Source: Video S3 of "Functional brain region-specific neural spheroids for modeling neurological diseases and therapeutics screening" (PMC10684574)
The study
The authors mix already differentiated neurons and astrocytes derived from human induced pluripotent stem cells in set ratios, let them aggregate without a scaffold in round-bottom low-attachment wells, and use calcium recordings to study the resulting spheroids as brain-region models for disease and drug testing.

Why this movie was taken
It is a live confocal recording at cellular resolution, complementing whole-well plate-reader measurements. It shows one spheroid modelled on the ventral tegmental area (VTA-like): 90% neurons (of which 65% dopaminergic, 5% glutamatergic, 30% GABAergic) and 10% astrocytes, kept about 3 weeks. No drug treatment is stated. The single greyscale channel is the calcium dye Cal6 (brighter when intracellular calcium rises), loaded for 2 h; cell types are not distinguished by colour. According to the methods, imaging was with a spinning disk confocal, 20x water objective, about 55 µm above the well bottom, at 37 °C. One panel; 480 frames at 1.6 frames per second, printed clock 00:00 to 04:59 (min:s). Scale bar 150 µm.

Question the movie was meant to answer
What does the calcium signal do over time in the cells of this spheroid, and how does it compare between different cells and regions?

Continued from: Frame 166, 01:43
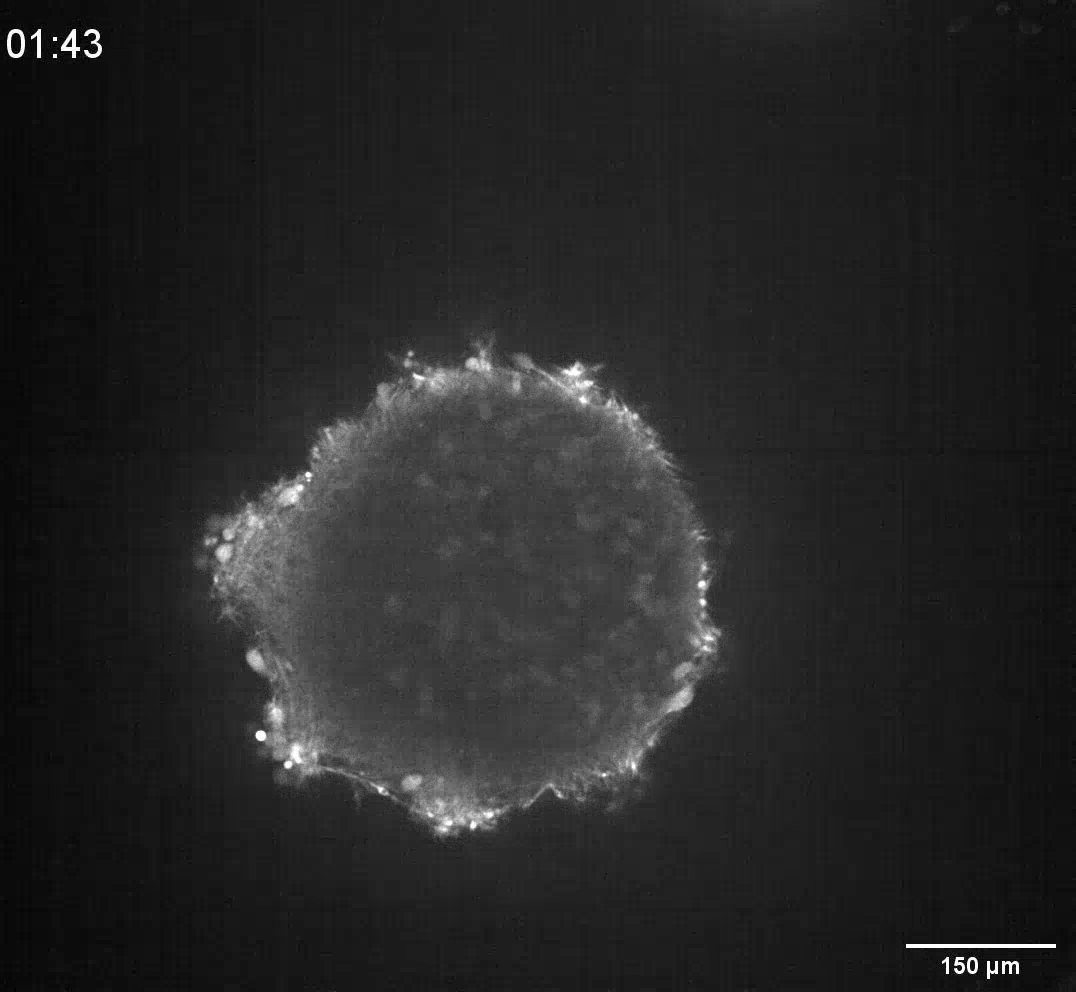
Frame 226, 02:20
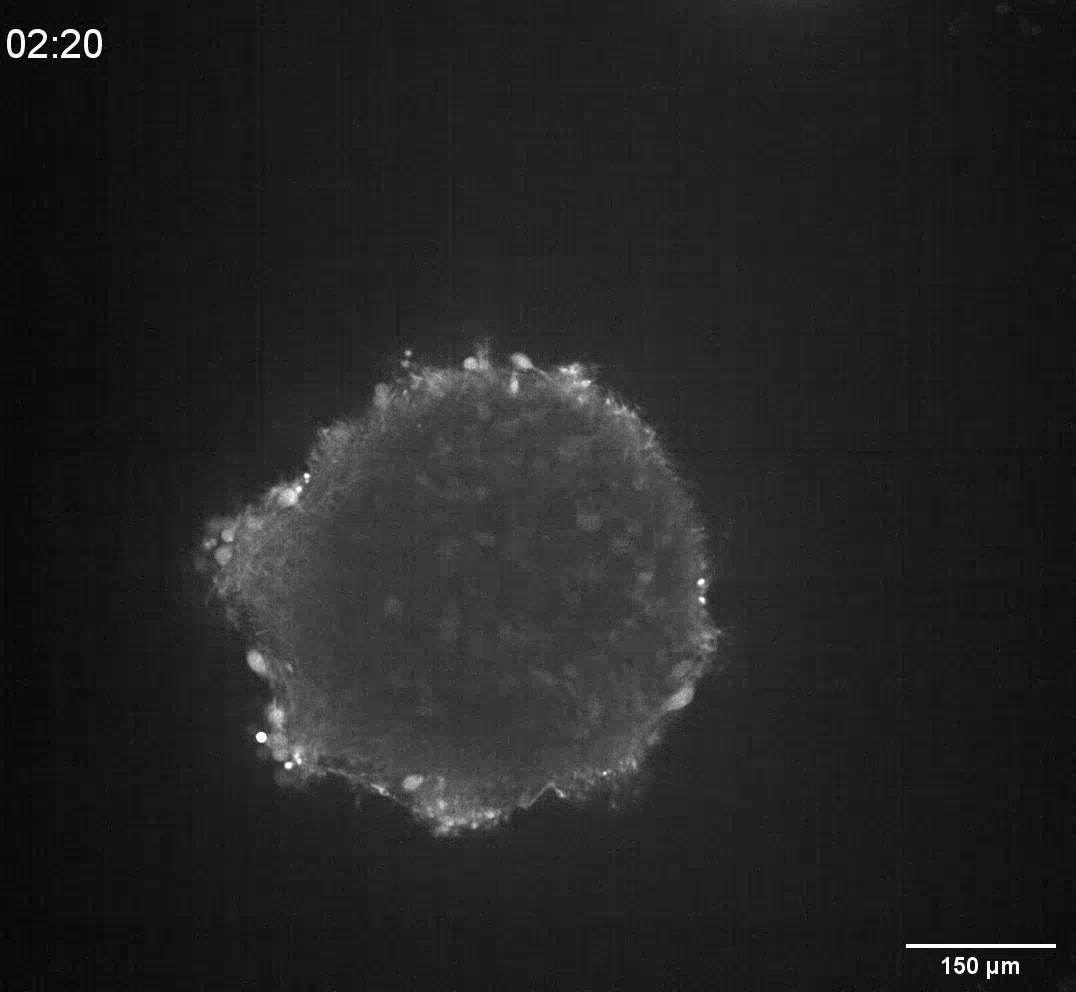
The network clears calcium until about 02:01, then makes a weak shared rise. Between about 02:10 and 02:17 rim, bulge and interior neuropil brighten together to roughly 12–14% of a burst, then ease back by 02:20. The climb takes several seconds rather than the second or so of a burst onset. Three flank or upper-rim somata and a small deep soma rise by half or more of their burst response, while the elongated deep cell stays silent. This looks like a partial recruitment that failed to ignite the network, perhaps because transmitter stores or excitability had not recovered, or because inhibition contained it.

Other cells keep their own pace. On the upper rim, a rounded cell and a small elongated body just beneath it brighten by about 02:08, before that weak rise, and stay bright at 02:20, favouring local calcium activity in neurons or astrocytes. The clearest soma in the cell-rich flank again peaks every 6–8 s, near 01:45, 01:51, 01:58, 02:06, 02:13 and 02:19. The rounded cell at the bulge's outer edge returns to a low level, so its earlier rise was a burst-linked transient.

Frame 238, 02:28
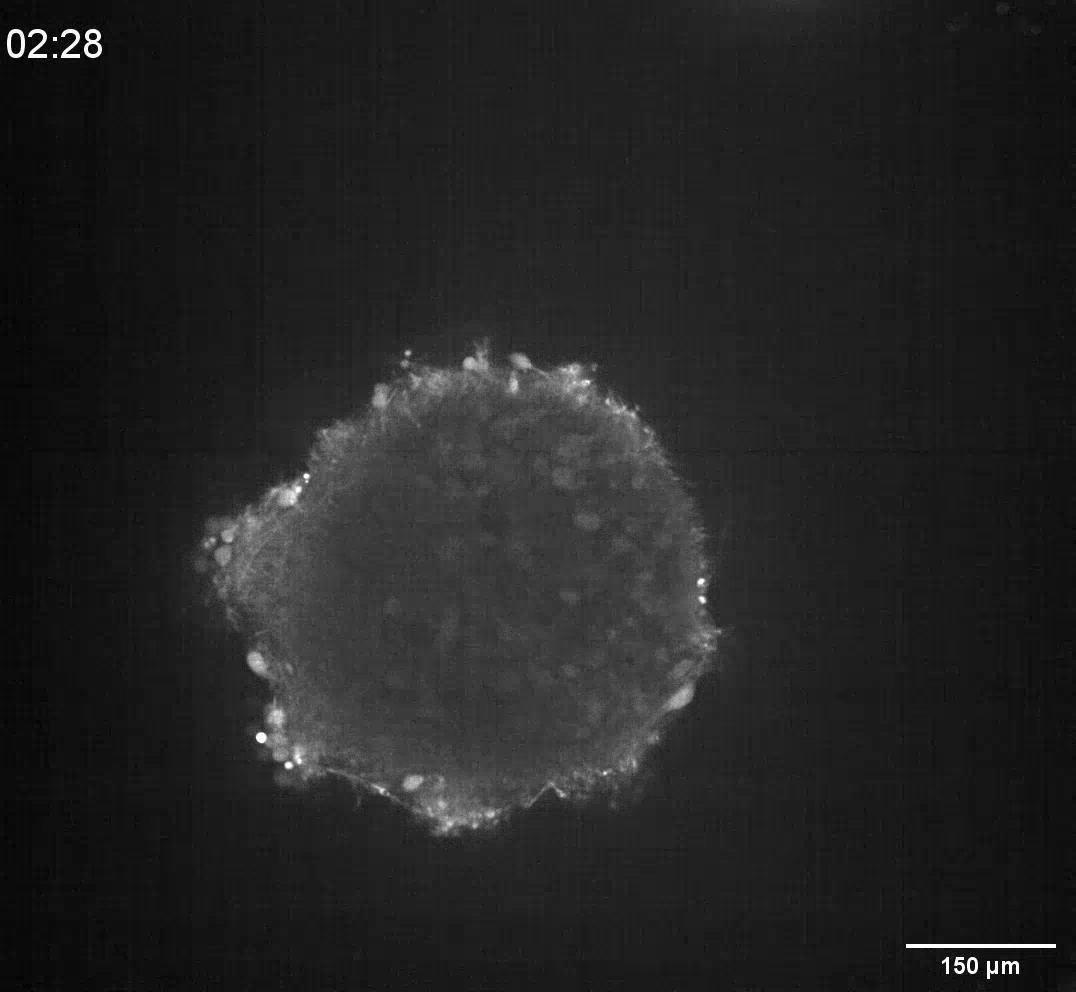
The spheroid remains between bursts, with local calcium activity rather than network-wide firing. Rim and bulge neurites stay close to their low level, and about 76 s after the second burst began no third is evident, so the earlier 70 s interval is not a strict period. The bulge's neurites look marginally clearer at 02:28, possibly early recruitment as at 01:11, but this is near the noise.

In the cell-rich flank, a soma barely visible at 02:20 gains contrast from about 02:23 and stays distinct, while its well-defined neighbour strengthens until about 02:26, then eases. Because the surrounding neuropil hardly darkens, this supports real calcium rises better than the earlier unmasking did. Their seconds-long, staggered course fits astrocytic store release or asynchronous neuronal firing. Several central somata and an isolated one nearer the bulge fade, as expected if each cell follows its own timing, though slight focal drift could contribute.

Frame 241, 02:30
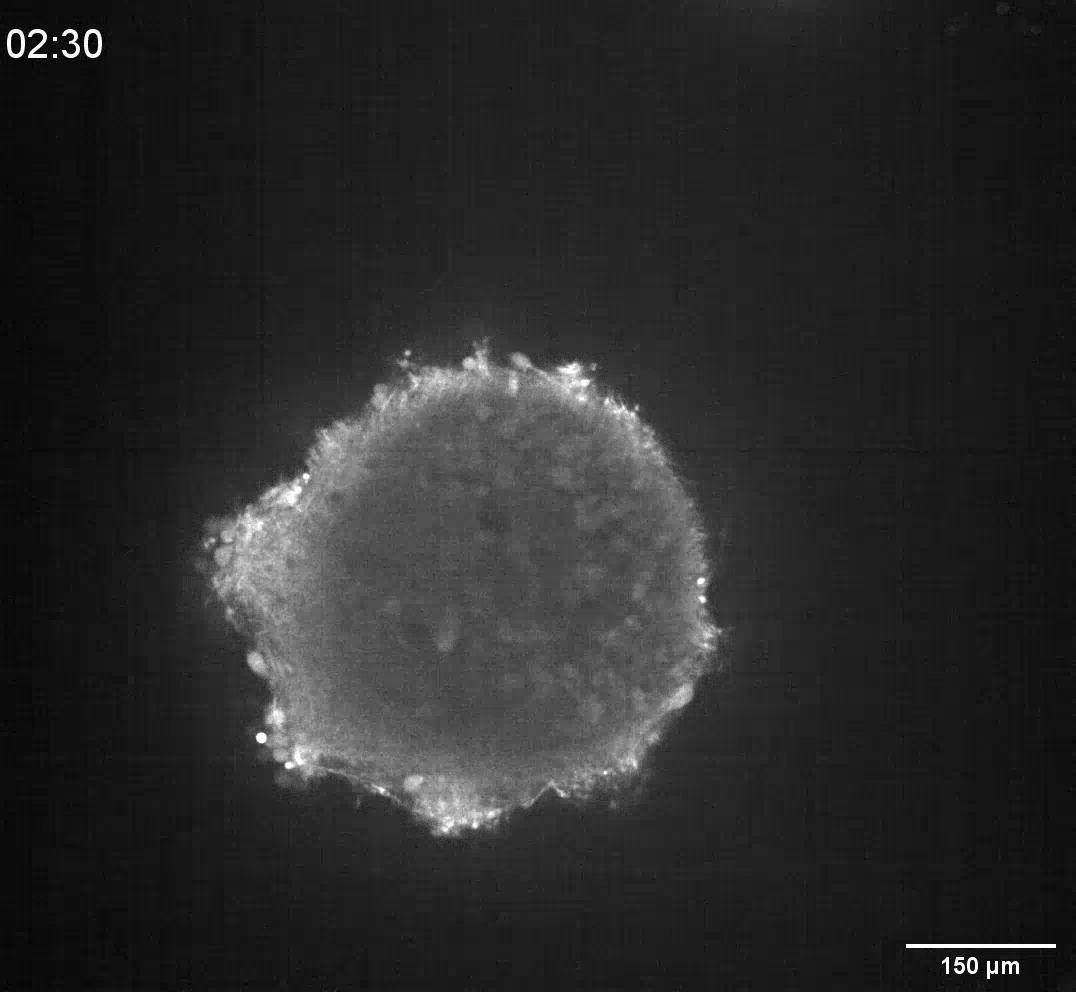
The network fires a third shared burst, about 77 s after the second, so long recoveries of similar but unequal length now separate three bursts. Calcium edges up over the first 0.6 s, jumps through rim neurites and interior neuropil in the next step, then climbs more gently. This sequence resembles the second onset and suggests recurrent excitation: a few active neurons recruit others until firing becomes network-wide.

The elongated deep cell is already distinct during the small first step, before the large neuropil rise. In the first two bursts it appeared only once the neuropil had jumped, so it is a regular participant whose place in the order varies. Its repeated, fast rises make a neuronal identity more likely. It need not be a pacemaker, since the true initiators may lie outside this plane. The slight brightening at 02:28 now fits early recruitment, shared by bulge and interior.

The clearest soma in the cell-rich flank again loses contrast as the burst starts. Its transients between bursts show that it is loaded and responsive, so it is probably not recruited, or is suppressed, by network firing. A central dark spot also emerges, marking weakly responding or poorly loaded cells.

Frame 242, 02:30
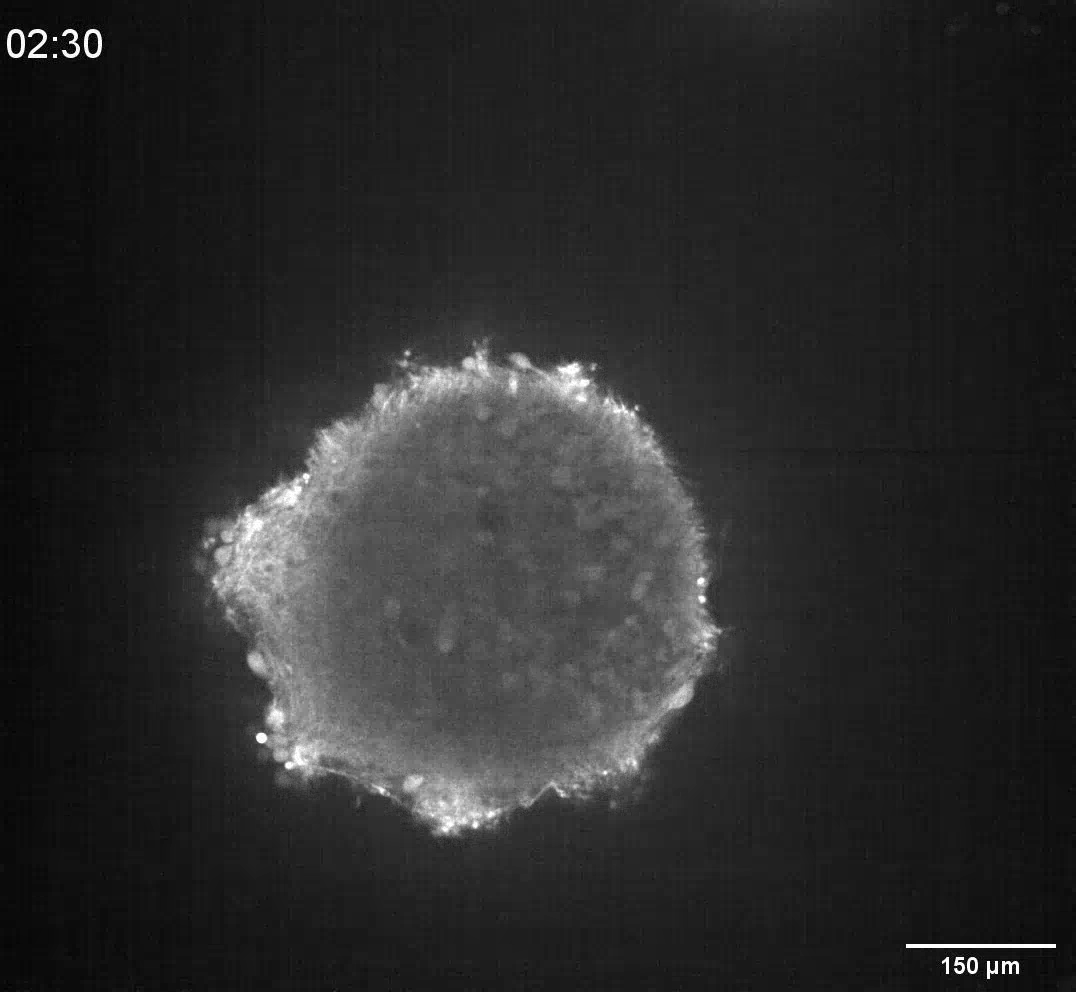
The third burst is still in its rising phase. Over this 0.6 s step, calcium climbs further in rim and bulge neurites, by roughly a seventh of its full rise, and by about a tenth in the interior neuropil. Entry still exceeds clearance after the rapid recruitment, as in the second burst, and the interior is closer to its plateau.

The newer feature is in the interior cell bodies. Several somata in the cell-rich flank, one beneath the upper rim and a small one beside the elongated deep cell become more distinct, while the elongated cell gains nothing and may already be losing contrast. This suggests staggered responses: some neurons peak early, and others load calcium later because they are recruited later or because their larger cell bodies fill more slowly than thin neurites. Dark spots beside these cells persist, and the large rounded rim cells change little in this step.

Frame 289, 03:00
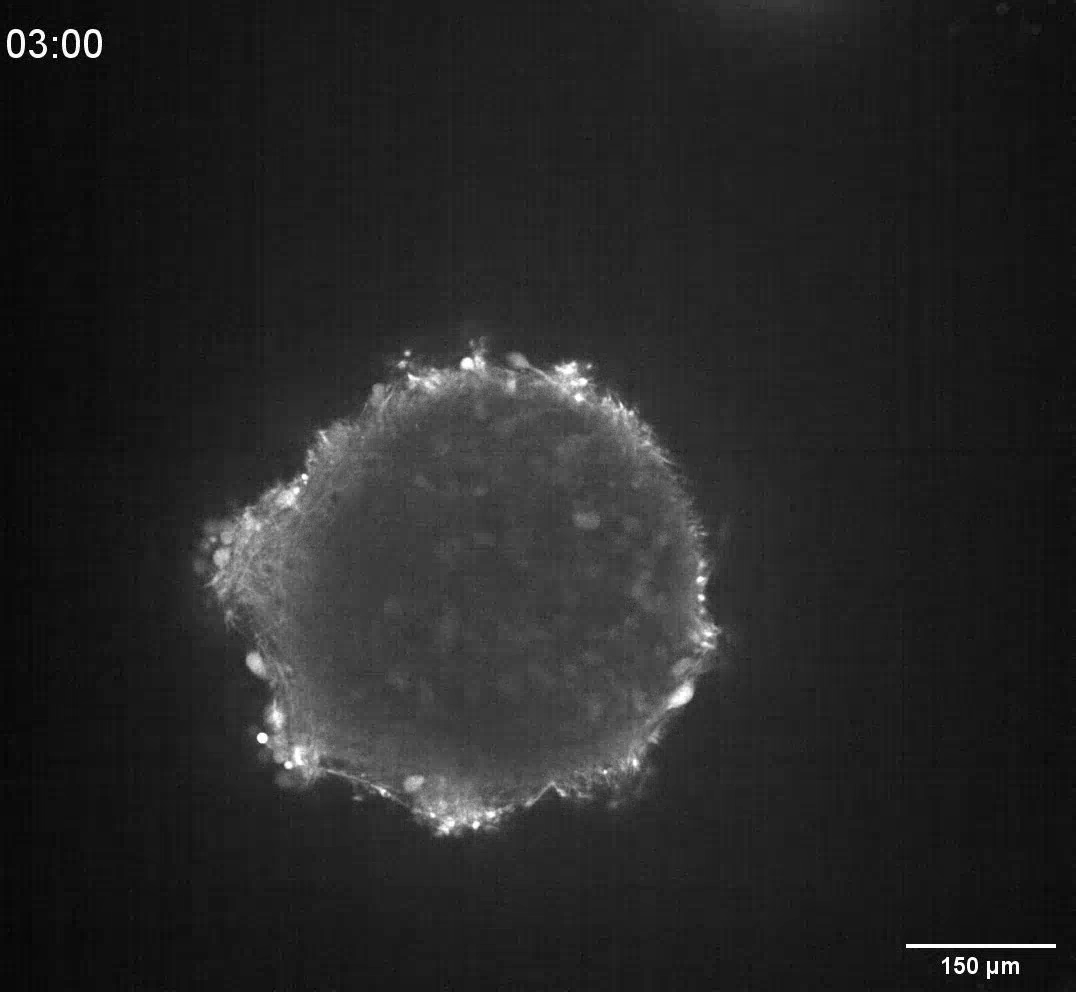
The third burst repeats the time course of the first two. Neurons hold calcium high, easing from about 02:45, then rim neurites and interior neuropil dim together from about 02:56 and reach half height near 02:58. Three bursts of 28–29 s strengthen the case for a built-in stopping process, whether calcium-activated potassium current, transmitter depletion or inhibition. Clearance is only beginning at 03:00.

The elongated deep cell stays up for its first few seconds, then gives separate transients near 02:38 and 02:55 and is low again at 03:00. As in the first two bursts it fires in several bouts while the network stays active, but their spacing now stretches to about 17 s, so the pattern is not fixed.

Other cells rise on their own schedule. A rounded cell on the lower rim of the cell-rich flank climbs slowly, peaks some 20 s into the burst and stays bright as neurites dim; such a delay fits slow neuronal loading or an astrocyte responding to released transmitter. By 03:00 the flank's clearest soma peaks again, much as it did at 00:36 and 01:45: its own transients resume as the network falls silent. A small rounded upper-rim cell also stands out.

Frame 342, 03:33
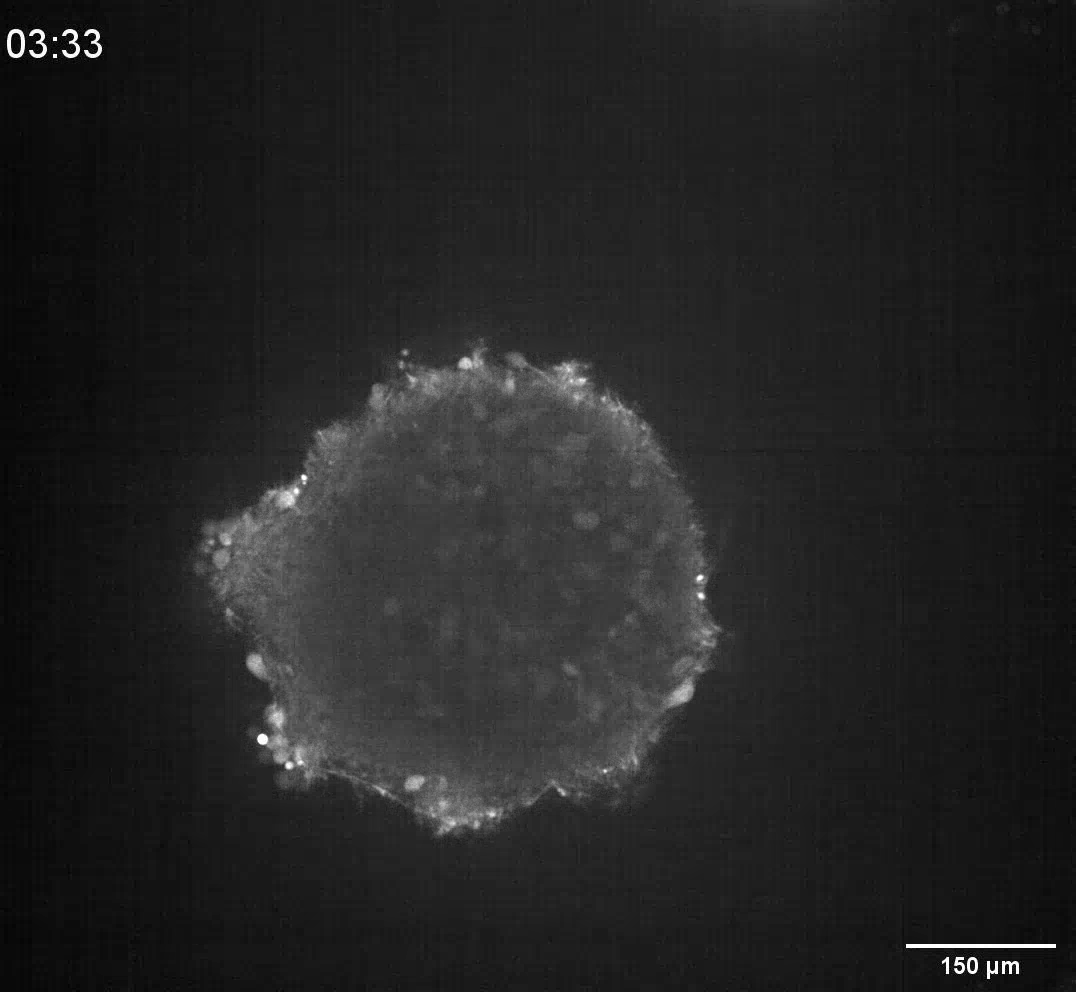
The network completes its third recovery and is probably entering a fourth burst. Neurons clear most of their remaining calcium by about 03:11, and rim and bulge neurites stay low through 03:27 with only a slight creep upward. Unlike the two earlier recoveries, this one contains no distinct weak shared rise. At 03:33 interior and bulge neuropil brighten slightly together. If this is another onset, it comes about 65 s after the third, sooner than the previous 70 and 77 s gaps, so recovery time varies and late local excitation may decide when recruitment succeeds. A soma in the lower part of the cell-rich flank flashes at 03:32–03:33, just before or during this rise, while the elongated deep cell is not yet above its resting contrast.

The clearest soma in the cell-rich flank keeps producing separate transients, near 03:00, 03:05, 03:17 and 03:25, with shrinking peaks, rather than one slow decline. The rounded cell on that flank's lower rim loses its signal by 03:33 after outlasting the neurites by several seconds, so slow clearance or an astrocytic response remains plausible. Interior neuropil returns to the same low level after each burst, so bleaching is minor.

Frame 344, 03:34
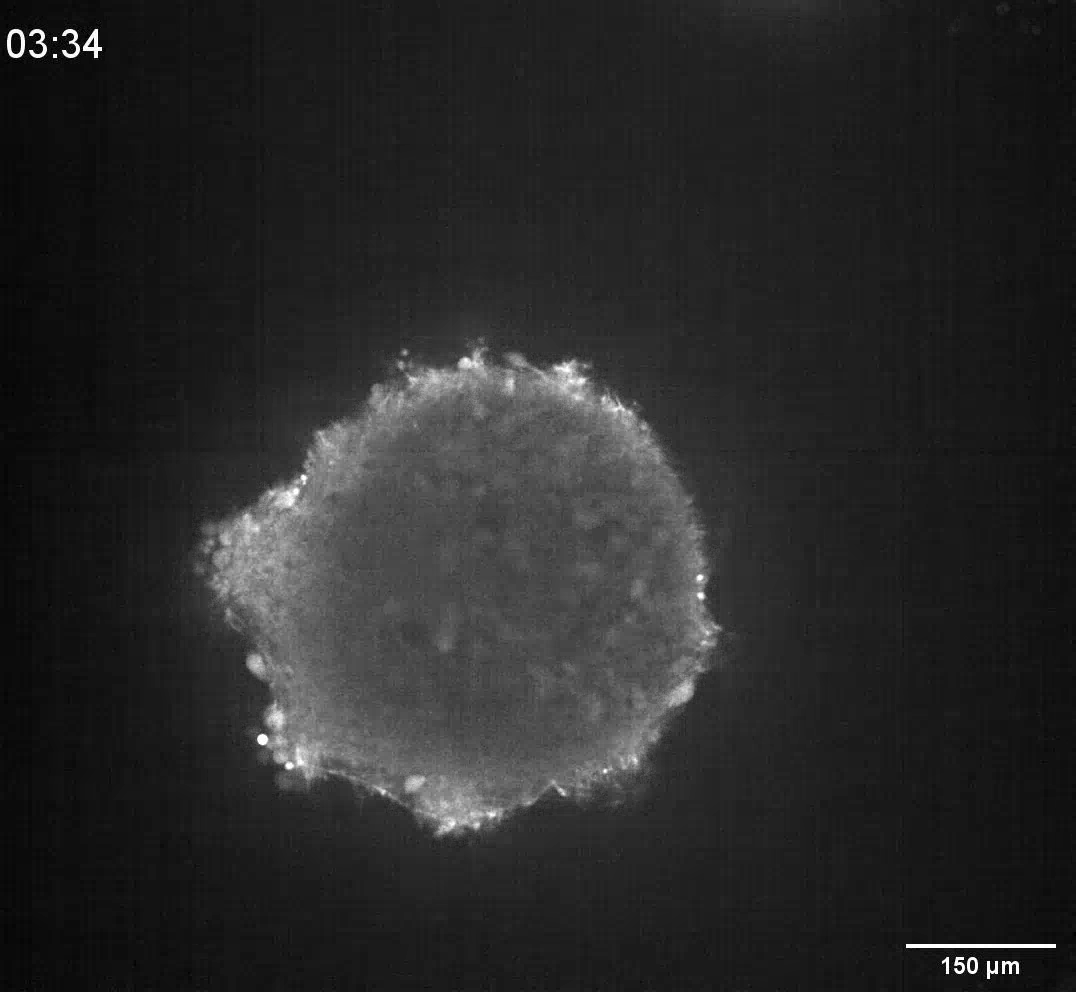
The network is now clearly in its fourth burst, confirming the onset suspected at 03:33, about 65 s after the third. Calcium again edges up over the first 0.6 s, then jumps through rim and bulge neurites and interior neuropil in the next step. Gaps of about 70, 77 and 65 s paired with the same two-step rise suggest that the waiting time varies, while recurrent excitation recruits the network in much the same way once started.

The elongated deep cell gains contrast in the first step and more in the second, leading the main neuropil rise as in the third burst but not the first two. A small soma toward the outer side of the cell-rich flank, nearly 200 µm away, also emerges in the first step. Early recruitment therefore seems spread out rather than confined to one focus, although initiators outside this plane remain possible. The flank's clearest soma again loses contrast as its surroundings brighten, consistent with its drop-out in earlier bursts, while dark spots beside it mark weakly responding or poorly loaded cells.

